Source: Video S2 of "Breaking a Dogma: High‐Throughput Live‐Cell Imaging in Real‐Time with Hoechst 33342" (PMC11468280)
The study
The authors test whether a DNA dye normally reserved for endpoint staining can be present during live imaging, using low concentrations, and examine whether it affects cell number, viability and behaviour in several cell lines and primary cells.

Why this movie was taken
It examines a specialised primary cell type on a regular inverted fluorescence microscope (Zeiss Axiovert, Axiocam 503 mono). Primary rat ventricular cardiomyocytes (1 million per 3 cm dish) received fresh prewarmed medium with 14 nM Hoechst every second day, before each recording. Grey views are phase contrast; blue views are Hoechst, which labels nuclear DNA. The movie is edited from short screen-recorded clips of the live preview, so a mouse cursor can appear. Printed labels give the day, from Day 0 to Day 20, with recordings every two days. Replay is sped up fourfold. No scale bar is visible in the two frames seen, and the frame interval is not stated. The caption mentions no untreated control.

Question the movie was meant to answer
How do the cardiomyocytes behave and look on each recording day during repeated Hoechst exposure, and does this change over the culture period?

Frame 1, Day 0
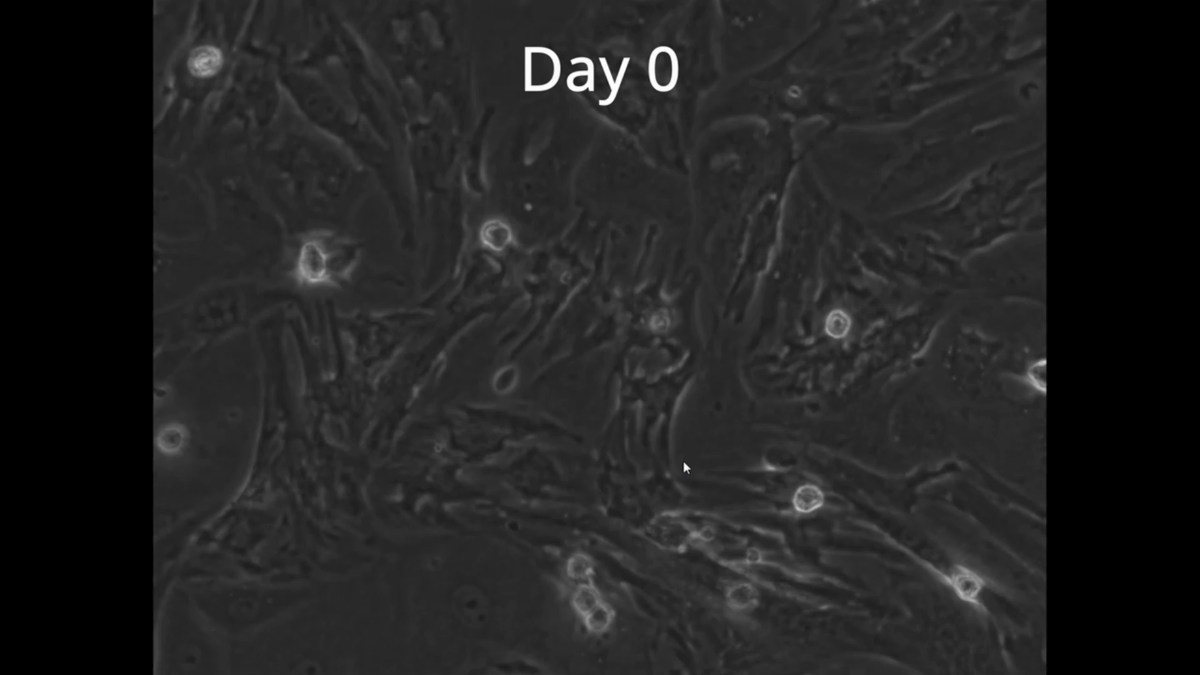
Ventricular cardiomyocytes are contractile cells: a membrane action potential lets calcium in, the sarcoplasmic reticulum releases more, and myosin pulls on actin within the sarcomeres. In other rat ventricular cultures, especially neonatal ones, cells often beat spontaneously, and gap junctions pass the excitation between neighbours so that they contract together. Beating is therefore a demanding readout of health, needing intact membranes, ATP supply and calcium cycling. Hoechst enters living cells and sits in the minor groove of AT-rich DNA, where enough dye, or its short-wavelength excitation, could disturb transcription or damage DNA. The experiment asks whether repeated 14 nM doses leave these cells contracting and structurally sound.

At Day 0 the culture is already attached and spread, so this is probably the first recording day rather than the day of plating. Elongated and polygonal cells touch in a loose network, and many carry coarse, parallel ridges that probably reflect bundled myofibrils and tension, though phase contrast does not resolve sarcomeres here. Smoother, very thin areas between them may be flat non-myocytes such as fibroblasts, or bare dish. Scattered rounded, phase-bright cells are probably unattached or dying after isolation, a common background in primary preparations. One still frame cannot show beating, and this view gives no nuclear signal.

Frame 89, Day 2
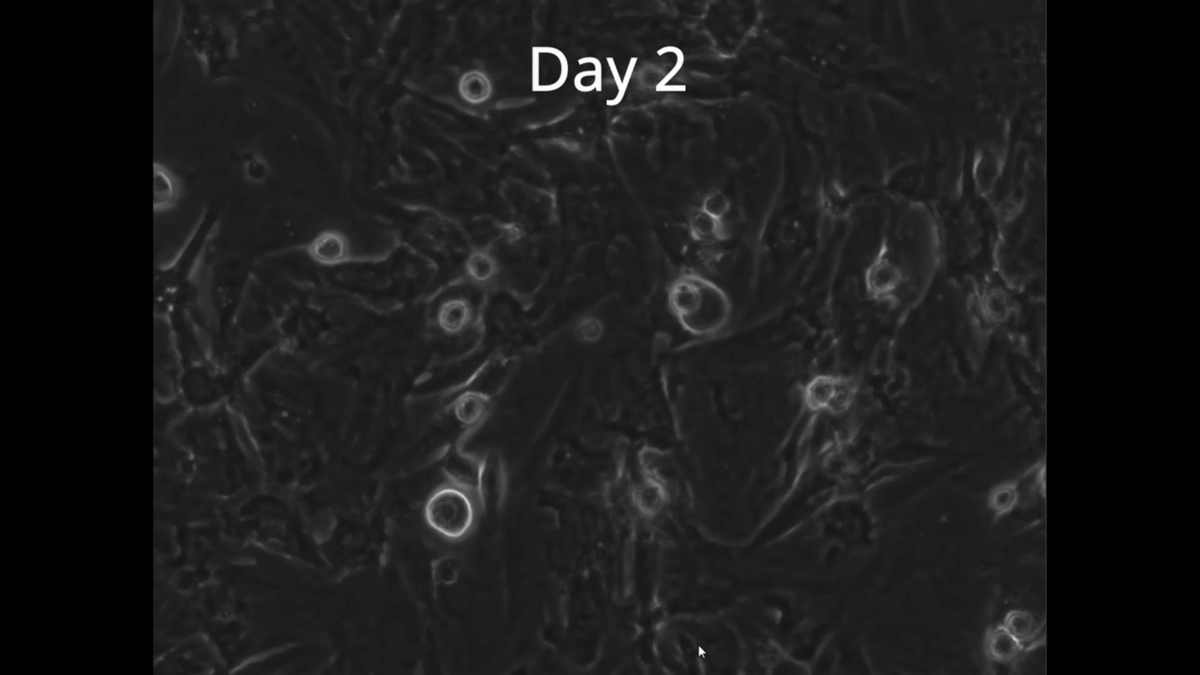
The Day 0 culture mixes intact, spread cells with a dying minority. Hoechst enters the living cells and labels mostly smooth, oval nuclei, while several rounded, phase-bright cells coincide with compact, intense or fragmented DNA. That fits chromatin condensation and nuclear breakup in apoptosis, supporting the earlier reading; isolation stress is a likely cause, though a dye effect cannot be excluded without a control. Large, faint nuclei also lie within smooth, thin areas, so at least some of those are flat cells, probably non-myocytes, rather than bare dish. The ridged cells probably already beat weakly: several separated patches shift by a small fraction of a nuclear width and return together, early and again late in the phase clip, and some nuclei do so under Hoechst. The smooth areas stay still, which fits myocytes pulling locally rather than stage drift.

By Day 2, spread cells still form an attached network. Rounded cells persist, and two are large, one with a blister-like compartment, perhaps from swelling or membrane blebbing. The cell arrangement does not match Day 0, so this is probably another field, and individual fates or a change in death rate cannot be inferred.

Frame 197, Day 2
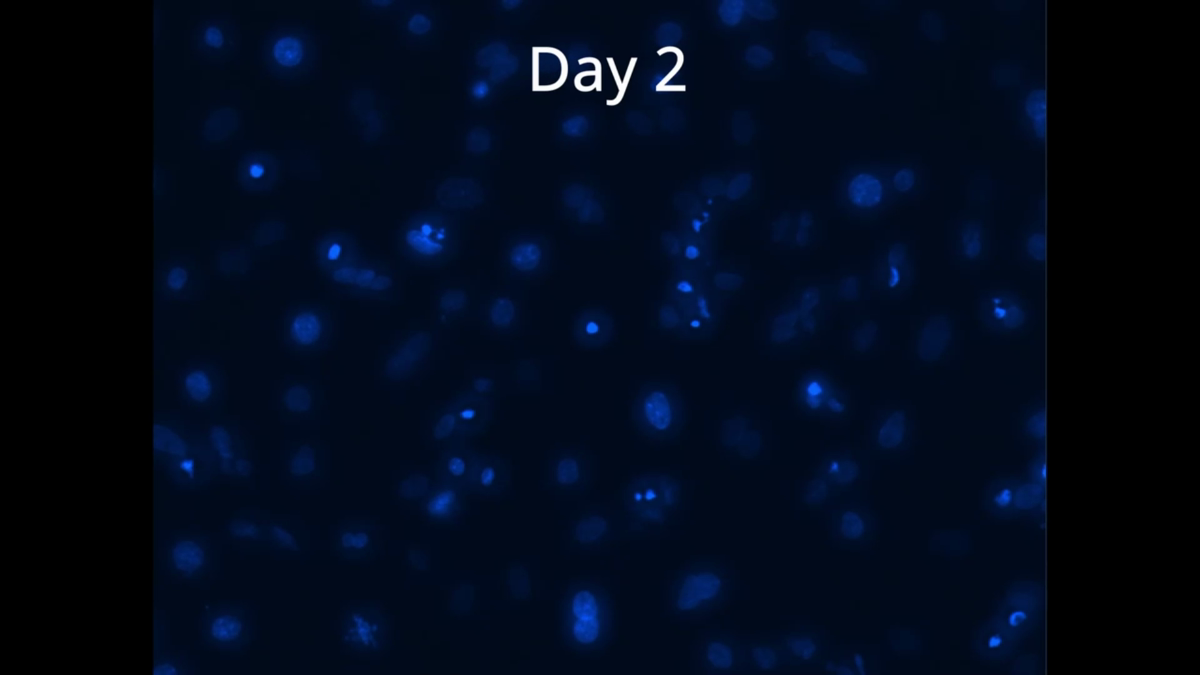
The Day 2 myocytes are contracting. In the phase view, ridged cells across the field shift together by up to several per cent of a nuclear width, hold for about 9 frames and spring back, roughly every 25 frames. Different patches move in different directions, as cells pulling along their own axes do and a drifting stage does not. Under Hoechst many nuclei make the same slow, shared tug and recoil, so excitation and sarcomere shortening work in dye-loaded cells. The common timing suggests that gap junctions couple much of this network.

Apoptosis is also in progress. Many rounded cells hold small, intense or broken DNA bodies, and two beside spread cells form crescents, resembling the chromatin caps of apoptosis when nucleases cut DNA and it packs against the nuclear envelope. The blistered cell's compact DNA lies at its denser side, leaving the large compartment without obvious signal, as expected of a membrane bleb. The other large, round cell overlies a diffuse nucleus, so rounding alone does not prove death.

Most spread cells keep dim, oval nuclei. One touching pair may be a binucleate myocyte, common in rat heart, or two neighbours; a spiky DNA mass could be a mitotic figure or breakup. Without an untreated control, isolation injury and dye toxicity remain unseparated.

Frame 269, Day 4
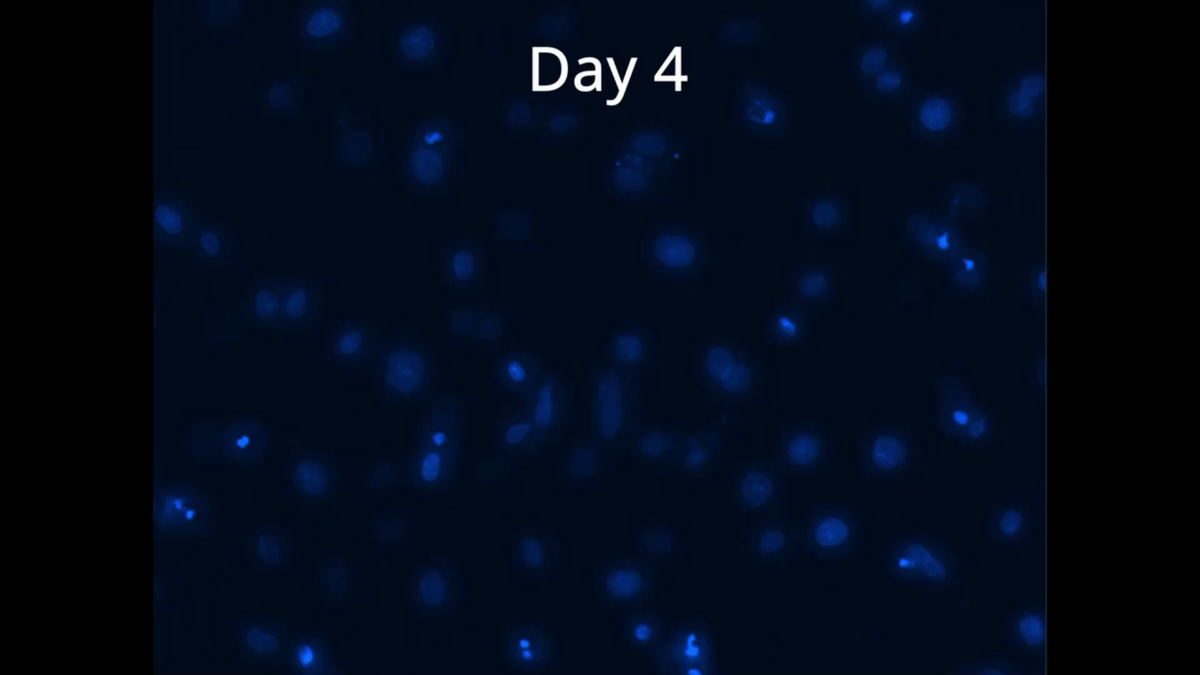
The Day 4 culture keeps a living, attached layer while the dying minority persists. In the phase view, spread cells form broad, thin sheets between coarser, ridged strands, so these cells are holding adhesions and probably cytoskeletal tension. Their nuclei remain mostly smooth, oval and undivided into fragments, with no widespread chromatin condensation after repeated dosing.

Hoechst again finds compact, intense DNA in many rounded cells, including a solitary one, a clump resting on a large flat cell, and the small cells along a thin sheet's edge. A few other rounded bodies show only faint signal: they may be anucleate remnants, cells with degraded DNA, or cells above the focal plane. Several nuclei lie in close pairs, compatible with binucleate myocytes, though borders are too unclear to tell.

Nuclei look sparser than on Day 2, but the arrangement differs, so sampling another field could explain this as well as cell loss. Unlike the Day 2 field, this one shows no shared shortening and recoil in the phase clip, which lasts longer than two Day 2 beat intervals. Its myocytes are probably quiescent, beating too weakly to register, or few in this area.

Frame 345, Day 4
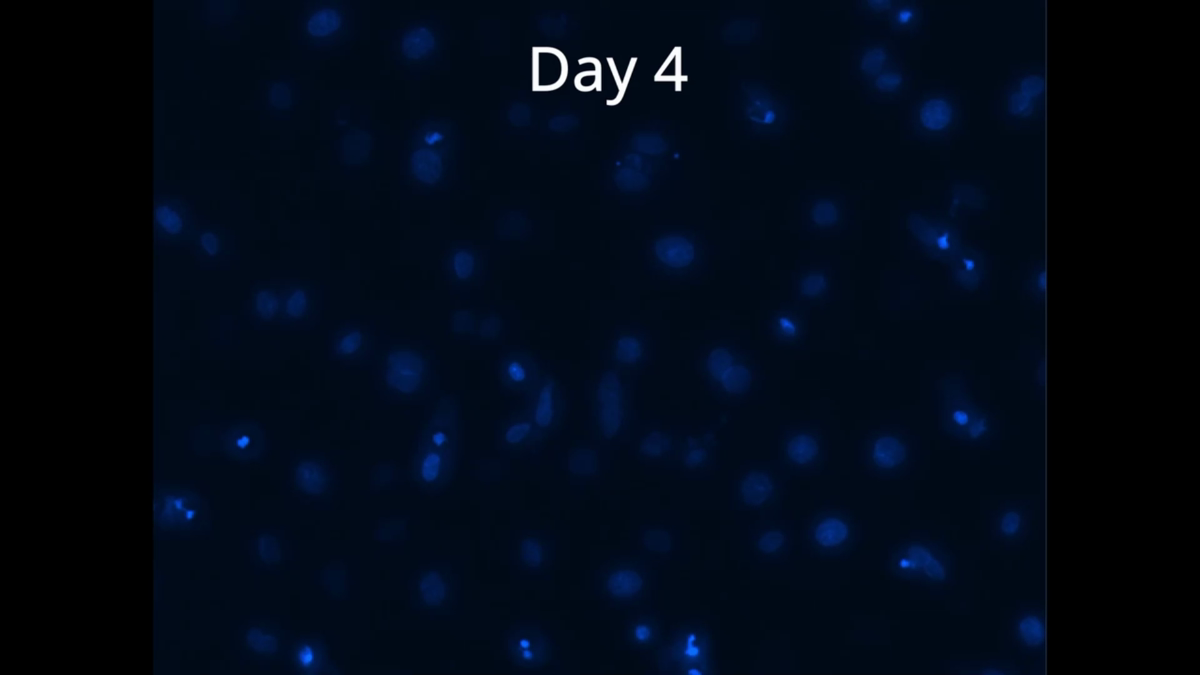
The Day 4 culture shows no visible change during this short Hoechst clip. Both the smooth, oval nuclei and the compact or fragmented DNA bodies keep their positions and shapes, so no cell is seen entering apoptosis or dividing. This is expected, because chromatin condensation and nuclear breakup usually take many minutes to hours.

The stillness also bears on contraction. Sarcomere shortening in a beating myocyte tugs its nucleus, and coupled cells shift several nuclei together and then let them recoil, as the Day 2 nuclei did. No such repeated displacement appears here, even in the close nuclear pairs that might belong to binucleate myocytes, which agrees with the still phase view. These cells may be quiescent, weakly coupled, or beating too rarely or too weakly to register, and nuclei of non-myocytes would not necessarily move at all. The slight fading of nuclei, roughly a tenth of the signal, is more likely dye bleaching than DNA loss. Nuclear integrity persists in most cells, while this field, unlike Day 2, shows no beat.

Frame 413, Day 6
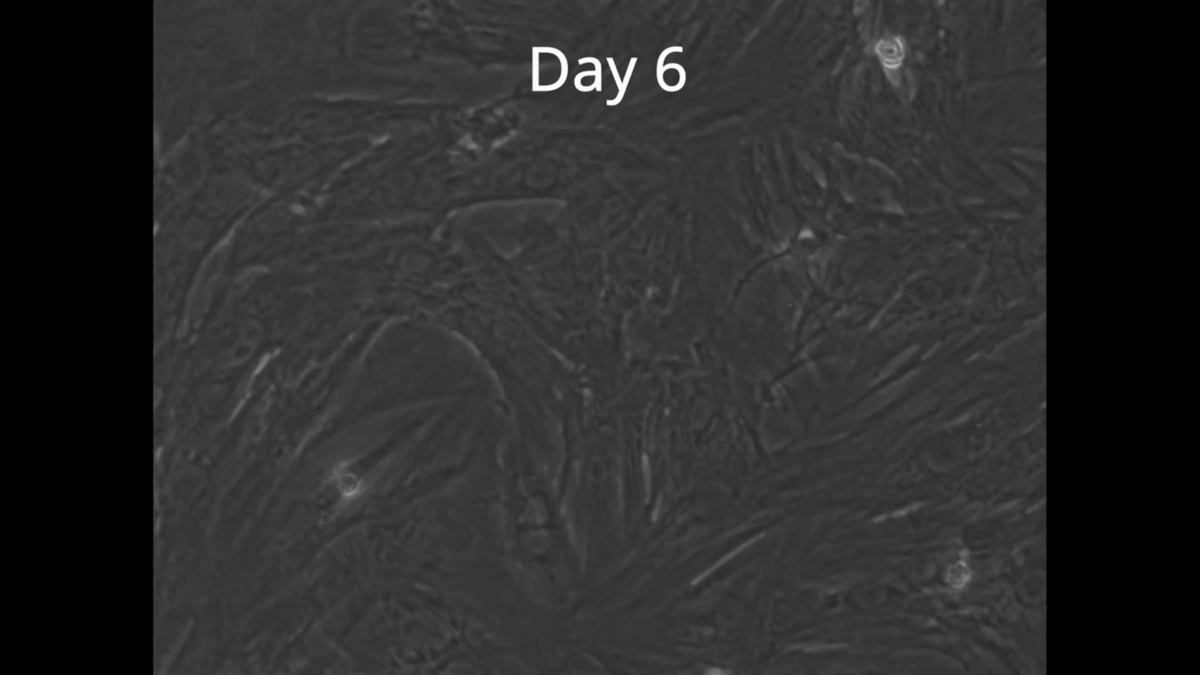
By Day 6 the culture has become a nearly continuous layer, with elongated cells packed into locally parallel bundles that turn between neighbouring domains. The cells have probably kept spreading and aligning along shared lines of tension, with actin and, in myocytes, myofibrils pulling against adhesions. Non-myocytes such as fibroblasts may also have multiplied to fill the gaps, since they commonly do so in cardiac cultures; phase contrast cannot separate the two reliably. Broad, smooth cells with curved margins still lie among the bundles.

Only a few rounded, phase-bright cells remain. Dead cells probably detached and left with the medium changes, or were engulfed by neighbours, but this appears to be another field, so neither a falling death rate nor growth is proven.

Myocytes in the layer contract weakly. Several separated patches of bundles shift by a small fraction of a nuclear width and return at the same moments, at irregular intervals, while the broad smooth cells between them stay still. Distant patches moving in step suggests electrical coupling through the layer. The attached layer therefore survives repeated Hoechst dosing with some contraction, though it is faint here.

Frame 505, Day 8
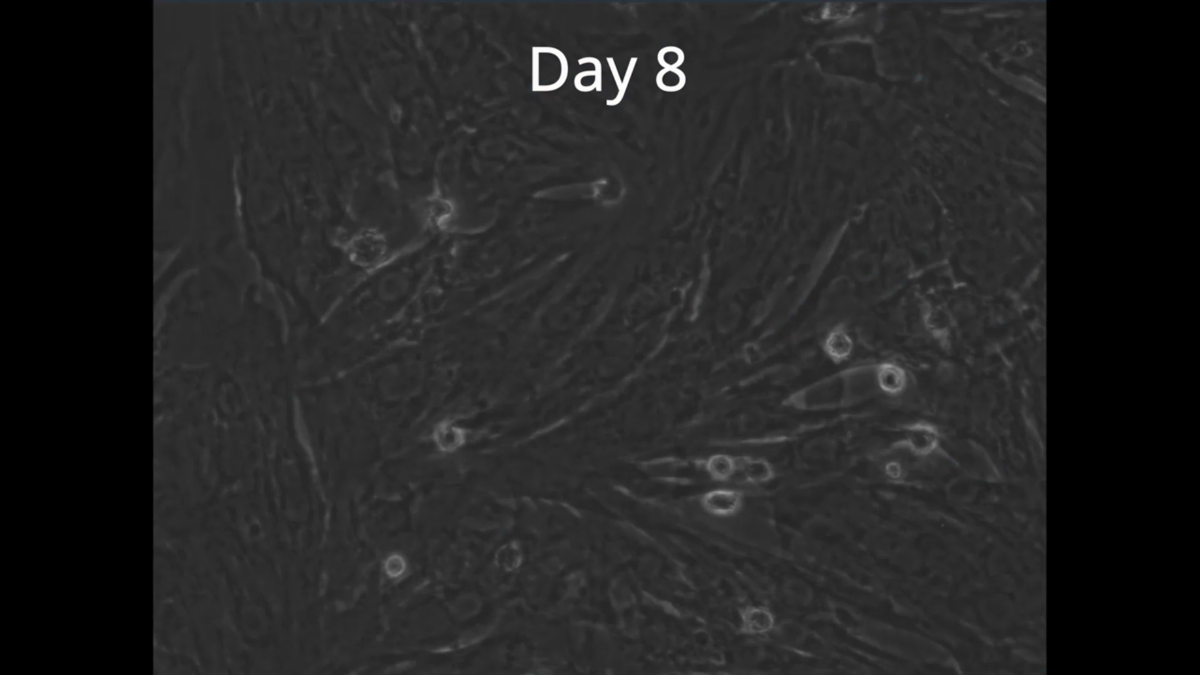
The Day 6 layer is beating, and it is mostly intact at the nuclear level. Many nuclei shift and recoil together by a small fraction of their width, at intervals of about 9 to 15 frames, as myocytes tug the nuclei anchored in their cytoskeleton. This confirms the weak movement in the phase view with a separate signal.

Hoechst shows many smooth, oval nuclei and only isolated abnormal DNA. One phase-bright cell coincides with broken DNA bodies, as in apoptosis, but the other two show no matching compact DNA, so they may be remnants or debris. One nucleus is a narrow, intense, ragged bar that could be a metaphase plate seen edge-on or a condensed, dying nucleus; it does not change during the clip, so its fate is unresolved.

By Day 8, elongated cells still form a continuous, aligned layer, probably held by cell contacts and adhesions under tension. Rounded, phase-bright cells are more numerous here than in the Day 6 view, several clustered on or beside spindle-shaped cells. They may be dying cells, loosely attached debris or cells rounding for mitosis, which Hoechst should help separate. The field differs, so rising death or a cumulative dye effect cannot be inferred.

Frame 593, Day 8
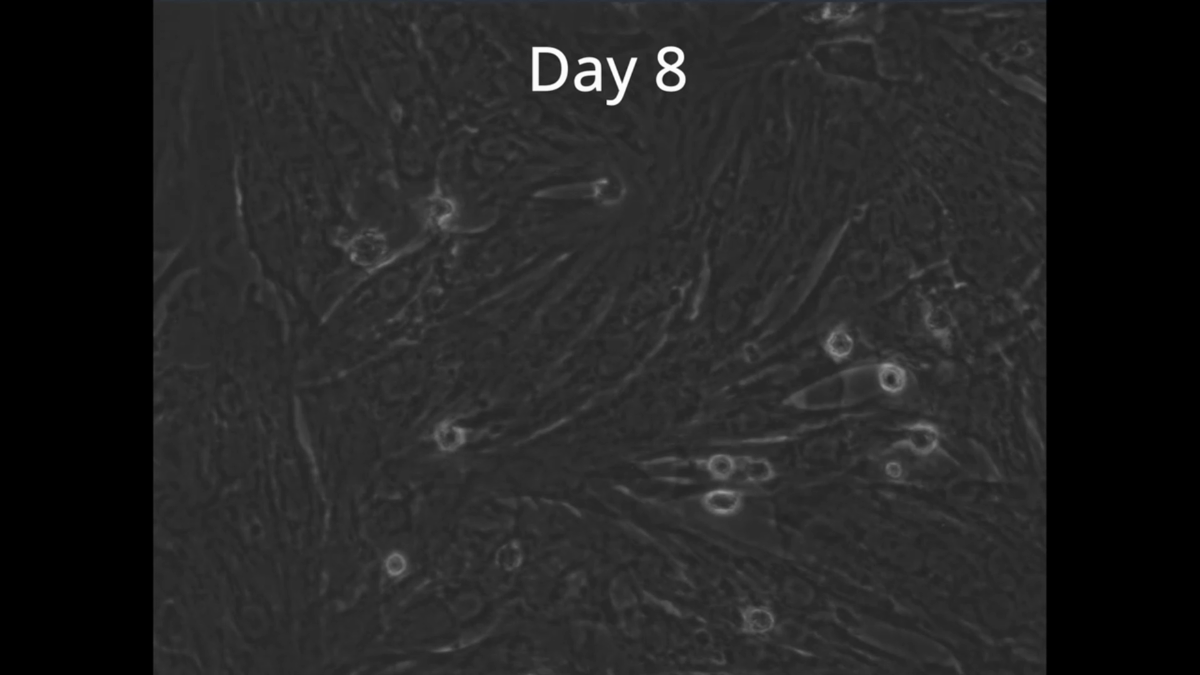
A patch of the Day 8 layer contracts while its neighbours stay quiet. The elongated cells in one fan of bundles make a fast shared shift and a slower return, several times and at irregular intervals, with smaller movements in step elsewhere. A fast pull with slower relaxation is what calcium-triggered sarcomere shortening followed by calcium reuptake would give. The movement is only a small fraction of a nuclear width, so these beats are weak or few of the cells here are myocytes.

The clustered rounded, phase-bright cells lie outside the moving patch, and the one tested barely moves. Strong beats would rock cells resting on them, so the cells beneath this cluster are probably quiescent or non-myocytes.

The rounded cells also stay put rather than drifting, so most are probably still tethered to the layer. None visibly blebs, divides or breaks apart. In other cells, apoptotic blebbing can change the outline within seconds to minutes, so these may be past that phase, or not apoptotic at all; the phase view alone cannot decide.

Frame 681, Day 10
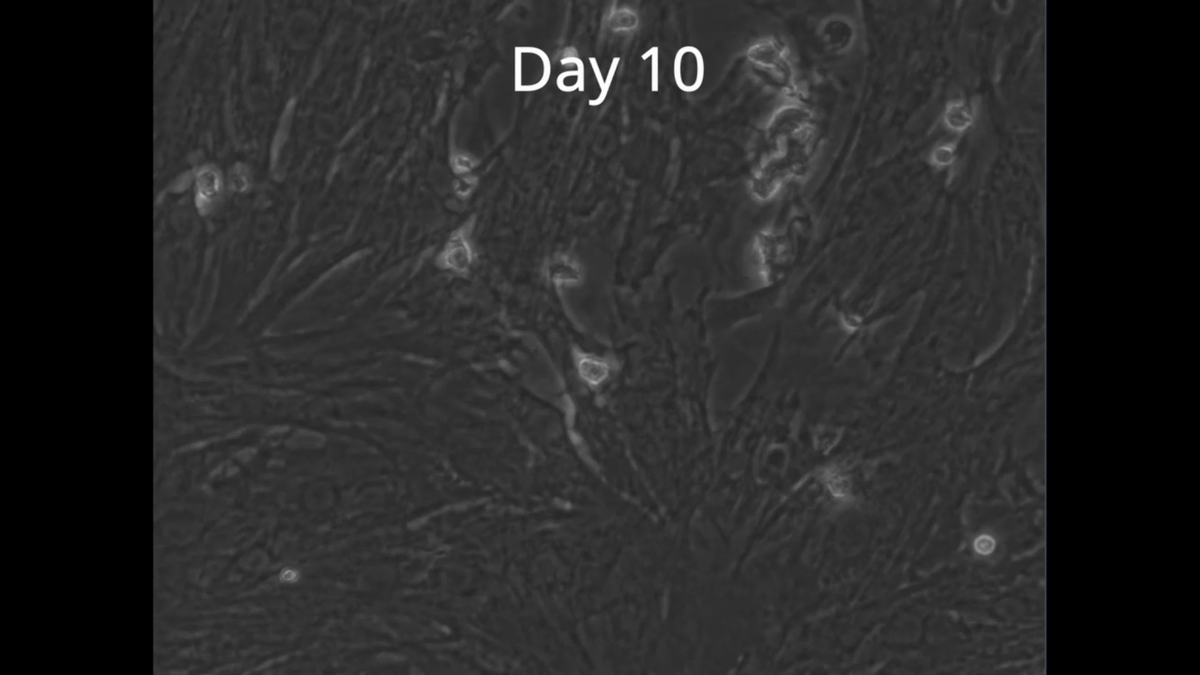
The Day 8 layer is densely nucleated, largely intact and beating. Groups of nuclei shift and recoil together by a few per cent of a nuclear width at irregular intervals. They are most mobile in and near the fan of bundles that moved in the phase view, so contraction there is confirmed with the nuclear signal.

Hoechst shows mostly smooth, oval nuclei in the attached cells, without widespread condensation. The dye also tests the rounded cells: two small ones coincide with compact DNA, supporting death, but most others lack a matching condensed body or clear mitotic figure. Many may therefore be anucleate remnants or debris, which weakens the mitotic-rounding idea. One cluster of lobed DNA lies away from a clear rounded cell; it could be a misshapen nucleus, overlapping nuclei or early breakup.

By Day 10, aligned, ridged cells still fill most of what is probably another field, so adhesions and tension-bearing cytoskeleton persist. Smooth patches with sharp, curved edges interrupt them, perhaps flat non-myocytes or places where the layer has retracted. A column of irregular, phase-bright material beside one patch is probably clumped dead cells or debris. Local detachment is possible, but this change of field cannot show culture-wide decline or dye toxicity.

